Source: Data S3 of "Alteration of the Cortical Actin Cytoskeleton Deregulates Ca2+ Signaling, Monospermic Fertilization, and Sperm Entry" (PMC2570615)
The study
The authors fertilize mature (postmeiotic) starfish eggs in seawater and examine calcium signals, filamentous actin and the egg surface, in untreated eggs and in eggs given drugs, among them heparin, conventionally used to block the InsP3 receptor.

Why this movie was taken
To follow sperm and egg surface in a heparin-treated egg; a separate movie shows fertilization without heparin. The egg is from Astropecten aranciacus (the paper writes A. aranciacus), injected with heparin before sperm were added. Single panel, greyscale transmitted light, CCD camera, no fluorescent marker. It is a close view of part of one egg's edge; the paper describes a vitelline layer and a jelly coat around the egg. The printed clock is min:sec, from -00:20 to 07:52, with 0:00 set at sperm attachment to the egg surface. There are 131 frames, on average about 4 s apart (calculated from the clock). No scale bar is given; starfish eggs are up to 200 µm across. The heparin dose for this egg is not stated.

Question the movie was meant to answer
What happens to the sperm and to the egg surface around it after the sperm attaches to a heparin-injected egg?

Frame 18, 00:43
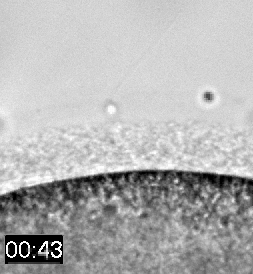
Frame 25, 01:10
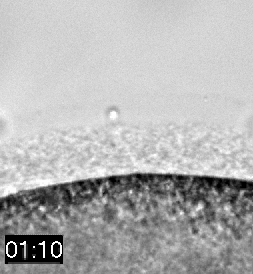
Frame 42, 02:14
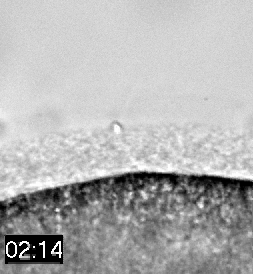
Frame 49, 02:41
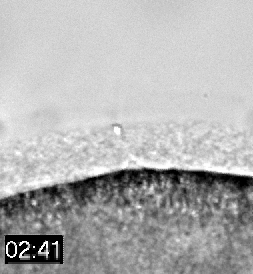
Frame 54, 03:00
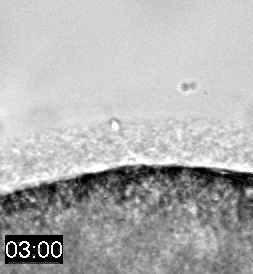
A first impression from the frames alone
The vitelline layer first separates near a briefly resident second sperm, away from the tethered sperm's crest. Frames show: the first pale split inside the dark cortical edge opens at 02:48-03:00 on the far flank. It lies well away from the crest assigned to the tethered sperm and roughly below the earlier resting place of the second sperm, within a few head widths. Only from about 03:11 does a thin separated layer appear beside the crest. Known: cortical granule exocytosis normally follows calcium outward from a sperm contact. Inference: the brief second sperm, or another sperm out of view or focus, may have activated the egg, while the tethered sperm failed to do so or acted late. The notes link the response mainly to the first sperm. The second sperm looked out of focus and may never have touched the egg, and local adhesion could also decide where lifting is first seen.

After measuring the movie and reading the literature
Egg coat lifts first away from filmed sperm
In the one drug-treated starfish egg filmed, the coat first peels away well to one side of the sperm being followed; the cause was not tested, but a blurred, probable sperm at the picture's edge, where a second egg bulge later rose, fits better than the sperm that paused nearby and left.

When a starfish egg is activated, its cortical granules empty and the vitelline layer lifts. The first reader noticed that in this heparin-injected egg the layer first parts away from the tethered sperm, and proposed that a second sperm, resting briefly above, was responsible. This is one egg in one movie, with no calcium, membrane or DNA signal, so the order can be measured but the cause cannot be tested.

The order holds. A pale line opens inside the dark egg edge near x 224 from about 2:50 and grows steadily. At 4 of 4 detection thresholds x 224 opens first (frames 53-57), the crest side in frames 62-67, and an attached stretch between them last. By eye the crest side parts at frames 57-59, so the lead is roughly 20-40 s.

The attribution to the second sperm is weak. It stays from 0:24 to 0:58 about 75 px above the egg edge, drifting with a speck in the outer jelly, and leaves about 110 s before the split. It does not sink. The spot directly beneath it opens no earlier than the crest side, and no cone forms there. If its contact were offset like the tethered sperm's it would fall near the split, so it is unlikely but not excluded.

A better candidate is easy to miss. A blurred dark object at the right border is absent in frames 1-7, then present in 14 of 16 of frames 9-24 and 16 of 19 of frames 41-59, against 0 of 168 comparison patches. It sinks about 20 px into the jelly while the jelly speck moves about 2. A second cone later rises at that border. I infer another sperm there. Against this, the object is clipped, may be two objects (it changes between frames 40 and 41), and the split is not seen to enter from the border.

The tethered sperm did not clearly fail: the surface near it bulged from 2.1 to 3.8 px before any split, while the right flank flattened. Adhesion can hide release at a sperm site; in both movies cones cling to the coat. In the untreated egg, though, lifting starts beside the sperm.

The source paper gives the general account: heparin eggs take several sperm, start calcium at several sites, form many cones and lift the coat regionally. Its Fig. 8 shows both the second sperm and the second cone without comment. What is added is a local order of events in one egg, and a caution against reading it as one sperm acting alone.

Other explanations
1. The transient second sperm (x 207) activated the egg. FOR: it came first and lies within 17 px in x of the split; the crest is offset about 20 px right of the tethered head, and the same offset would put the second sperm's foot near x 227. AGAINST: it stayed about 75 px above the egg edge, did not sink, shows no tether and left about 110 s before the split; x 207 opens in frames 63-67, no earlier than the crest side; no cone forms there. About 8%.
2. The tethered sperm started the response, and adhesion or heparin's uneven cortical actin decided where lifting showed first. FOR: the crest bulges before any split while the right flank does not; cones stay stuck to the coat while their sides lift, in 2 of 2 movies; the paper shows lifting only where cortical actin has dispersed, and uneven thick cortical actin in a heparin egg. AGAINST: it does not explain the second cone; in the untreated egg lifting starts beside the sperm. About 33%; it can act together with the best explanation.
3. Noise or optical artefact. AGAINST: x 224 first at 4 of 4 thresholds, and the gap becomes the true perivitelline space. About 2%.
4. Other sperm wholly outside the view or focus: about 2%.

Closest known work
PMC2570615 (opened, passages read) is the nearest: same species and treatment; polyspermy, several calcium start sites, many cones, regional lifting. What is left as new is only the local order of lifting relative to each visible sperm in this one egg. PMC7158055 (opened, passages read): review restating that heparin abolishes the cortical flash and gives multiple abortive calcium waves from polyspermy; no local lifting order. PMC10669828 (opened, passages read): dithiothreitol gives uneven envelope separation in A. aranciacus; a different agent. PMC10000582, PMC2990714 and PMC9100012: seen in search only, not opened. A search for egg activation by a sperm that then leaves listed no matching title.

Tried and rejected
The first split detector locked on to the inner surface once the layer parted and gave false late onsets near the crest; it was replaced by one following a smooth fitted edge and then run at four thresholds. The border-contrast test over fixed rows reads about 0 in frames 33-40 because the object is then lower, in the granular jelly; pictures show it there at y about 134. The bulge measure at x 120 is too noisy to use (2.97 +/- 1.46). Mean cortical darkness showed broad darkening on the right and under the crest but no clear travelling front. Head areas show different magnifications, so distances stay in pixels. Rotating the control movie turned its edge the wrong way, so its lifting order was judged by eye.

